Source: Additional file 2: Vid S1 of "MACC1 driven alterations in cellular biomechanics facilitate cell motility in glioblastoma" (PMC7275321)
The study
The authors overexpress MACC1, a gene linked to metastasis, in the human glioblastoma lines U138 and U251 and compare them with control (EV) cells in migration, stiffness, adhesion, cytoskeleton and 3D aggregation.

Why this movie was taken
It is a recording of U138/EV control cells, without MACC1 overexpression, in the aggregation assay. 50,000 cells were plated in an agarose-coated well of a 96-well plate and left for 6 h before imaging. Single panel, greyscale, apparently transmitted light; no fluorescent marker is described. Darkness relative to the background serves as the measure of compactness. The red outline appears to be the aggregate edge found by the authors' software; other red lines are probably the tracked position, though the paper does not explain them. Assay images were taken every 15 min; whether every image is kept in the file is not stated. No clock or scale bar is visible.

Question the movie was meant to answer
How do the size, shape and compactness of a control U138 aggregate behave over the recording?

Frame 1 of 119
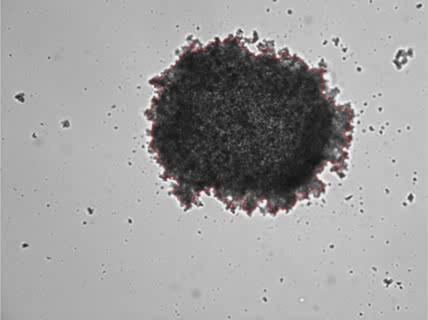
These U138 glioblastoma cells, carrying only the control vector, have been left on agarose, which gives them almost nothing to grip, so they can hold only to one another and to any matrix they secrete. In other cell types, aggregation under these conditions begins as cells settle and stick through cadherins and through integrins bound to shared matrix; actomyosin then pulls on those contacts, drawing the mass together and smoothing its surface until cohesion is balanced by the cells' resistance to being packed. The recording tests how far control cells carry this through, as the baseline for MACC1 overexpression.

About six hours after plating, the cells have already gathered into one coherent aggregate, but they have not finished compacting it. Its margin is scalloped, with clefts and paler clumps only loosely joined to the body, as expected if surface tension has not yet rounded the edge. Single cells and small clusters remain outside, some probably dead or debris. The middle lets through slightly more light than much of the surrounding band, so the mass is probably a thick, uneven disc, thinner or looser at its centre, rather than a sphere. Darkness reflects thickness as well as packing, so it measures compactness only indirectly.

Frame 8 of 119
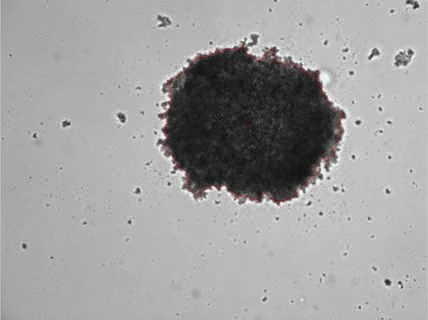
The control cells are compacting the aggregate by pulling it inward from all sides. Both diameters have shortened by roughly a tenth, so the projected area is down by about a fifth, and opposite margins retreat by similar amounts, which argues against simple drift. The loose clumps at the rim are drawn closer to the body and several clefts become shallower, although one deep notch persists, so the surface is not yet rounded.

The paler centre darkens steadily while the edge retreats. With no obvious mass shedding of cells, the same material probably now occupies a thicker, more tightly packed disc; compression exaggerates the loss of inner texture, so darkness cannot separate the two. Actomyosin tension acting through strengthening cell contacts is the likely driver, but is not seen here.

A detached cluster also closes its internal gaps, suggesting that compaction is local to contacting cells. Other clusters change position, probably carried by fluid or sliding on the agarose.

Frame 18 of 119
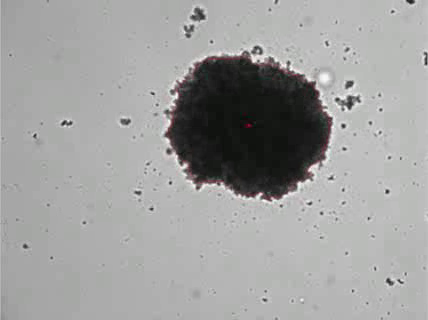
The control cells keep compacting the aggregate, now piling it toward the middle. Both diameters fall by about another tenth and the area by roughly a sixth. That is slower per frame than before, perhaps because the cells increasingly resist packing as free space between them runs out.

The centre, paler than its surroundings at the start, becomes the darkest region, while the rim stays lighter and textured. The flat disc is therefore probably becoming a dome, with cells moving inward and upward as well as packing closer. The middle is now nearly black, so further compaction there will be hard to read.

At the margin, the cells draw in the pale patches and reduce the deep notch to a shallow bay, consistent with contractile surface tension outweighing local irregularities, though the edge remains rough. A small cluster beside the upper rim follows the retreating edge, so it is probably tethered. Other clusters gather into neighbouring groups outside, but have not joined the main mass.

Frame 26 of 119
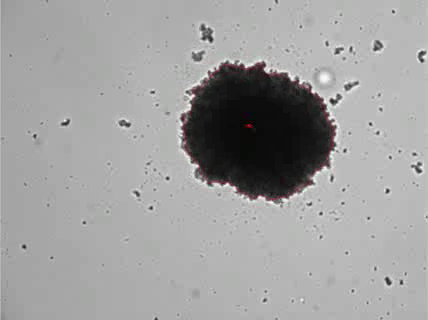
The control cells are still compacting the aggregate, and now they also add new cells to it. Both axes shorten by about 6%, so it shrinks without becoming rounder: it loses about 12% of its area, again a little more slowly per frame than before. The dark zone broadens toward the rim, consistent with continued doming, although the core is already too dark to measure.

Two neighbours join. The small cluster beside the upper margin makes contact, flattens and persists as a blunt peak on the body, which supports the earlier idea that it was tethered. A larger branched cluster on the flank drifts in, touches the margin by about frame 24 and is lost in the outline by frame 26, probably incorporated, although the advancing body could also be covering it. The surface therefore remains adhesive, and local smoothing lags: the edge stays rough even as the lower bay becomes shallower.

One side retreats while the opposite side advances slightly against stationary debris, so the whole aggregate is also sliding, mostly in the last two frames. Several other outside clusters approach it, probably carried by fluid or sliding down curved agarose rather than by directed migration.

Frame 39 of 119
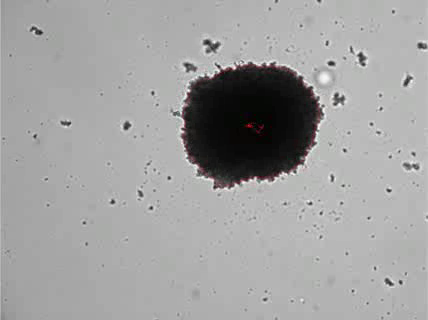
The control cells continue to compact the aggregate. Both axes shorten by 7 to 8%, cutting its area by about 15%. Per frame this is slower than in the previous interval, about 1.2% against 1.6%, so the slowing goes on, but resistance to packing does not yet balance the inward pull. The body keeps its oval proportions.

Smoothing also catches up: the cluster that made a peak on the upper margin soon sinks into the contour. Its cells probably widened their contacts with the body and were drawn in by cortical tension. The lower bay also nearly disappears, but a pale, loosely packed lump remains beside it and single cells still roughen the edge.

The aggregate slides one way, then back, and it turns as it does so: the outline swings by roughly 15 degrees, returns most of the way, then swings again by over 20 degrees in the last four frames. It therefore moves as one cohesive body, poorly anchored to agarose and probably pushed passively. Two neighbouring outside clusters merge, still separate from the body, so cells beyond it remain adhesive too.

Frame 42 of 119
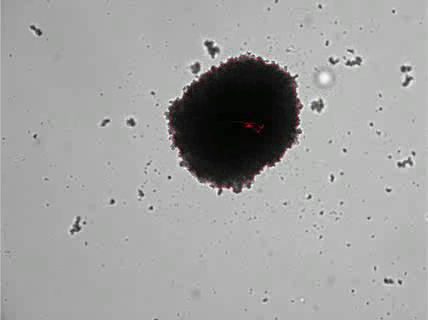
The control cells hold together firmly enough for the whole aggregate to turn as one body. Its shoulder, long axis and the pale loose lump all swing in the same direction, by roughly 20 to 30 degrees, while the mass slides sideways past stationary debris. This strengthens the earlier hint of rotation and argues against one side simply growing out. Projected area changes little, perhaps falling a few percent, so the altered outline mostly reflects turning rather than new compaction.

Weak anchorage to agarose would permit this. Fluid flow or an uneven slope could supply the torque, but coordinated cell traction, which turns some other spheroids, cannot be excluded.

The moving body meets a few free cells along its leading side, which appear to stick. The pale lump narrows and partly settles into the margin. A cluster beside the trailing side keeps pace with it and becomes more compact, and other clusters draw closer from several sides, still separate and probably sliding down curved agarose.

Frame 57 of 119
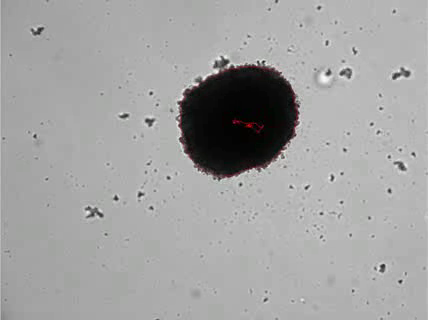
The control cells keep tightening the aggregate, reducing its area by just under a fifth without obvious shedding, at nearly the same rate per frame as before. There is still no plateau. The pale lump sinks into the lower margin and the projecting shoulder rounds off, probably as contractile tension and widening contacts draw loose surface cells inward. A shallow flat or hollow and protruding single cells remain, so smoothing lags at the scale of individual cells.

The whole body continues its earlier turn by about 15 degrees, then swings back by nearly 40. This reversal fits passive rocking on weakly anchored agarose better than sustained active rotation, though it does not exclude traction.

Two clusters disappear into the outline. A small one on the upper flank is met by the turning edge and lost within two or three frames; another on the opposite flank touches the body, stays attached as a short projection, then is lost too. Both were probably incorporated, although overlap could hide them. A third touches the upper edge, separates again as the body turns back, and meets it once more by the end, still distinct, so contact alone does not guarantee rapid incorporation. Several outlying groups also condense or merge, and many move centrally past stationary debris, supporting sliding down a curved surface.

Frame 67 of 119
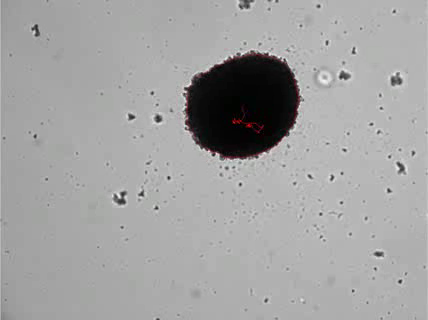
The control cells finally take in the cluster that had remained distinct at the upper edge. It flattens against the body within about two frames and is lost in the outline by the third, so its earlier persistence was a delay rather than failure to integrate. Probably its cells first widened their contacts, then tension drew them in, although overlap could also hide them.

Projected area falls by roughly a tenth, slower per frame than before, so compaction may be approaching its limit but has not stopped. The lower hollow disappears into a smooth, convex margin, while a shallow notch beside the opposite shoulder remains unsmoothed.

The body rocks one way and back, then slides toward its upper side, leaving fine particles beyond the trailing margin. These were probably uncovered debris, although some shedding is possible.

Outside, a branched cluster rounds up and another apparently joins a neighbouring cell before condensing. Small groups therefore still compact themselves, without needing the main mass.

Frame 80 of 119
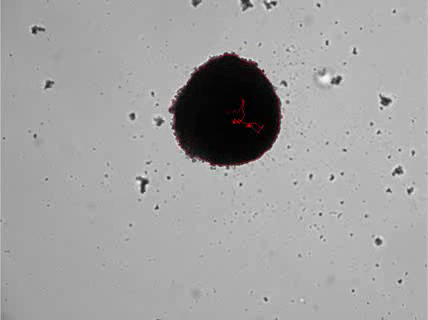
The control cells have stopped shrinking the aggregate: its area at the end equals that at the start, and it varies by only about a percent in between. After the earlier slowing this is a clear plateau, probably because resistance to packing now balances contractile pull. The core is too dark to exclude further internal compaction.

The projected outline still becomes rounder. The long axis shortens while the short axis lengthens, so their ratio falls from about 1.17 to 1.04 at constant area. Cells could be rearranging under surface tension, but tilting of the mass would look similar. Corners survive and one side stays flattened, suggesting cohesive, partly solid-like tissue that rounds slowly.

The body first swings one way by roughly 25 degrees over about ten frames, then reverses abruptly and turns the other way by some 50 to 60 degrees in the last three frames, while sliding sideways and toward its lower flank. A faintly paler patch on the margin turns with the corners, so this is turning of the whole mass.

The slide covers fine particles previously exposed below, supporting uncovered debris over shedding. A small clump lies just outside the opposite flank; it could be uncovered or newly detached. Outside, a branched cluster joins its neighbour, elongates, then condenses, so these cells remain adhesive and contractile.

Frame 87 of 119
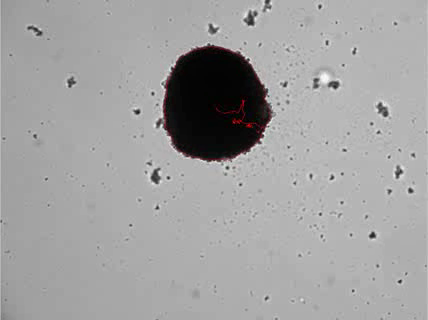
The control cells hold the aggregate together through its largest turn so far. A paler surface patch and the blunt corners travel the same way around the margin, the patch from the lower flank to the side, by about 130 degrees, continuing in the direction of the abrupt turn just before. Turning runs at about 20 degrees per frame at first and dies away by the end. Such a long one-way turn weakens my earlier case for simple rocking; flow or a slide down uneven agarose could drive it, but so could coordinated cell traction.

Shrinkage has stopped: projected area even rises by about 3% as the mass turns. The aggregate is therefore probably tilting as well as spinning, presenting a broader face, rather than loosening. The surface is not uniform either. As the turn ends, the patch stands out as a translucent, angular bulge, probably a thinner or looser layer of cells brought to the edge, though it could be local protrusion.

The aggregate also slides up against a nearly stationary small cluster, which touches its margin but is not yet absorbed. A branched cluster below rounds up, and others drift centrally, so supply of cells to the body may continue.

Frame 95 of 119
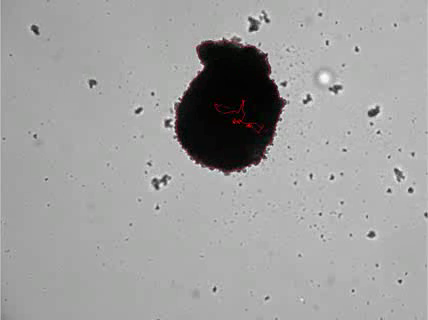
The control cells now show a large lobe on the upper flank of the aggregate, and it comes out from behind the main body rather than from outside. Nothing comparable lies free in the field in the frame before. At frame 89 only a rounded nub protrudes, already attached; over the next three or four frames progressively more of the same lobe slides or tilts into view while the rounded main body loses about 3% of its own area. It was probably a part of the aggregate, or a clump lying above or beneath it, that the preceding turn exposed. An arrival from beyond the field between two frames is unlikely but cannot be strictly excluded. Total projected area rises by about 9%, so this is uncovering or addition rather than spreading of cells, and it masks any continuing compaction.

The lobe is cohesive with the body. Its projected junction roughly doubles in length as it emerges; one flank becomes a shoulder with a shallow notch, while the other cleft stays sharp. The lobe darkens, suggesting packing or overlap. Spreading contacts and cortical tension could contribute to the widening, but exposure of more lobe explains much of it.

The pale patch swings back by about 50 degrees and the lobe by about 25 in the same direction, partly reversing the previous turn, so the join transmits some force though the lobe also shifts against the body. A small neighbouring cluster comes up against the lobe and is no longer separate, while the one on the flank remains distinct.

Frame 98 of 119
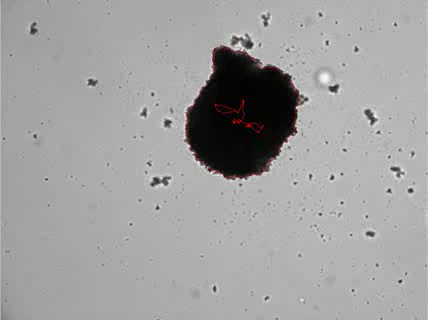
The control cells draw part of the lobe into the body's outline while the rest stays proud. The half of the lobe nearest the shoulder becomes continuous with the rounded body, so the area standing out from it falls by over a third, while total area is unchanged: this is rearrangement rather than compaction. The sharp cleft on the other flank opens into a shallow angle, and a dip lined by paler cells appears between shoulder and tip, leaving the tip on a base narrower than the lobe's original junction. The shoulder may be bound more firmly to the body, so that uneven pulling exposes a looser seam in the lobe, although tilting could produce the same outline. The body turns by only about 10 degrees and the tip barely turns with it.

The mass also slides away from the small flank cluster, which stays put, so their earlier apparent contact never became a firm bond. A pale clump on the lobe's outer edge is likewise left behind and meets an incoming cluster, so touching the lobe was not enough to hold it. On the leading side, a small clump disappears into the margin, probably captured, and another makes contact.

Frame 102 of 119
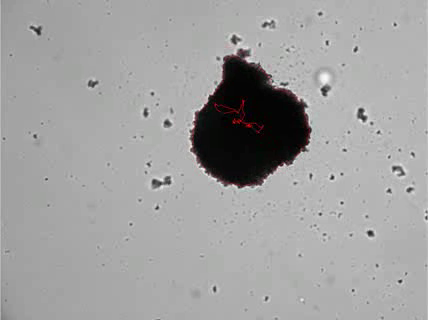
The control cells hold the lobe as a tapered cone without drawing it further in, while the aggregate turns a little. The dip between lobe and shoulder opens into a shallow angle, but the base of the cone does not widen measurably and the lobe stands out as far as before. If tension and spreading contacts are fusing it, they now act too slowly to see over four frames, and the softer angle could come from tilting. Shoulder and dip swing by roughly 10 degrees but the lobe tip turns less, so the lobe still seems to shear or bend against the body. Paler cells persist along the dip, probably a looser seam. Projected area falls by only about 1%, within the error of the outline.

The whole aggregate slides toward its lower, shoulder side. It probably takes up the small clump at its leading flank, while another lies outside the shoulder, uncovered or shed. The cluster pair above the lobe separates; one part follows and touches the tip, showing that their earlier meeting was weak.

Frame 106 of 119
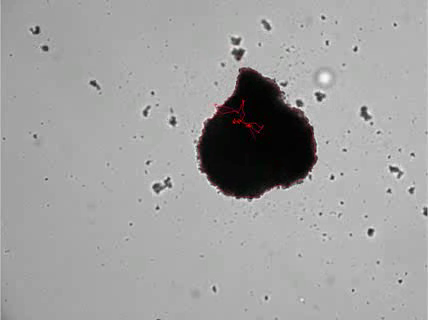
The control cells keep the lobe firmly joined as the whole aggregate slides further down and turns slightly, by perhaps 5 to 10 degrees, mostly before a clear slowing. This time the lobe tip swings the same way as the shoulder, so the join now probably transmits force better than when the lobe sheared against the body. The tip tapers and its outer flank becomes a smooth concave curve, consistent with cortical tension, though tilting could contribute. Paler cells still line the opposite dip. The lower flank bends inward into a shallow bay, so rounding is not uniform, and projected area is essentially unchanged.

The cluster touching the tip stays behind as the tip withdraws, so that contact was brief or weak rather than a lasting bond. A clump at the shoulder is similarly left outside, uncovered or loosely attached. Farther out, a branched cluster appears to lose a piece, though a newcomer is possible; another condenses into a rod.

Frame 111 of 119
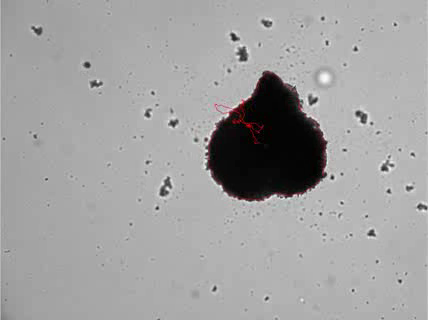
The control cells keep lobe and body moving as one piece. Over the first two frames, tip and shoulder swing together by roughly 10 degrees one way; they then reverse through some 20 to 25 degrees as the mass slides sideways. Tip, lower bay and a small bump on the flank turn by similar amounts, so the join now transmits force well, probably through broadened contacts. The reversal brings passive rocking back as a good explanation, though traction remains possible.

The returning lobe sweeps into two small clumps beside the dip. They become a paler fringe on its outer flank, probably captured, including the one last left outside the shoulder. This makes the dip more angular, so addition outpaces smoothing there, while the lower bay shrinks to a slight notch, through surface tension or tilting. A neighbouring cluster nearly touches but stays separate.

Projected area is essentially unchanged. Single cells remain beyond the retreating flank, loosely attached or uncovered.

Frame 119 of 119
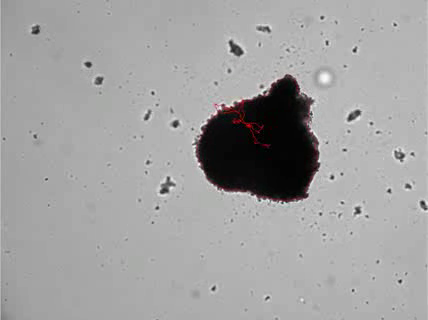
The control cells take in one more neighbour but do not round the aggregate. As the mass turns by about 20 degrees, nearly all by frame 115, the cluster that had stayed just outside the dip touches the lobe and merges into its fringe by frame 113. It stays translucent and ragged to the end, so it has probably stuck without being compacted. Lobe tip, lower bay and flank bump turn together, continuing the previous turn in the same direction, so the join holds. The bay flattens while the bump becomes a sharp corner, and the body then slides sideways into loose cells.

Outside, two clusters merge above the lobe and condense into one, while several others become compact, so these cells remain adhesive and contractile.

Projected area rises by 2 to 3%, as expected from the captured cluster. Over the recording, control cells compact strongly, reach a plateau, and finish with an angular, lobed mass. The lobe's base has barely changed since frame 98, so shape is held rather than smoothed, while the opaque core hides any further packing.

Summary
The control U138 cells grip agarose poorly, so they hold mainly to one another. Contact adhesion, probably with actomyosin tension, draws them together until resistance to packing balances the pull; neither was imaged, but in other cell lines forming spheroids on agarose, intact actin and cadherin contacts are needed (PMC6361217). If every 15-minute image was kept, frame n is (n−1)/4 h into imaging, which began 6 h after plating. At frame 1 the cells form a loose, scalloped disc. By frame 39 (9.5 h) they have halved its projected area, smoothed most clefts and darkened the centre, probably by piling up as well as packing. Shrinkage slows from nearly 3% per frame to about 1% and stops by about frame 68 (about 17 h), with area down about 64%. The aggregate slides and turns as one cohesive body, by nearly 180 degrees in frames 77–87, while its area creeps up by about 5%. Between frames 88 and 95 (about 22–23.5 h) a large lobe emerges from behind the body, raising area by about 9%. Part of it blends into the outline by frame 98; the rest persists, leaving an angular mass at frame 119 (29.5 h).

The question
The movie answers partly. Size is clear: projected area falls steeply from frame 1 to 39, more slowly to about 68, stays flat to 80, then rises slightly with turning and by about 9% when the lobe appears, and is nearly constant to 119. Shape is also clear: the cells turn a ragged oval disc into a smooth mass that keeps its oval proportions while shrinking and looks nearly round only at frame 80, still with blunt corners; the lobe then makes it angular (98, 119). Compactness is only partly answered. The centre plainly darkens between frames 1 and 39, but darkness mixes thickness with packing, and the near-black core hides later change. This is one control aggregate, so it shows neither well-to-well variation nor any MACC1 effect.

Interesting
1. A lobe appears without any mass approaching: an attached nub at frame 89 grows outward over frames 89–92. It could be part of the aggregate exposed by tilting, or a clump that lay above or beneath it. I am confident that it emerges from behind the body, not of its origin. A side view or 3D imaging with two cell labels would decide.

2. The lobe then stays: its base hardly changes from frame 98 to 119, about 5 h. This could mean that compacted tissue is viscous or partly solid; in other spheroids fusion also departs from simple liquid-drop behaviour (PMC7387529). The persistence is clear, the mechanism uncertain. Fuse aggregates of known age with and without a myosin inhibitor.

3. The whole aggregate turns, with a long one-way turn in frames 77–87 and reversals before and after. This could be passive rocking or coordinated traction. I am confident of turning, not of its cause. Track beads for flow, and compare live with fixed aggregates and with actin- or myosin-inhibited ones.

4. Contact does not ensure capture: clusters disappear into the margin by frames 26, 45 and 60, whereas others are left behind in frames 98 and 106. Adhesion may need time, or may differ between clusters with viability or age. I am moderately sure of the differing outcomes, since overlap can mimic capture. Label clusters and viability, and block cadherins or integrins separately.

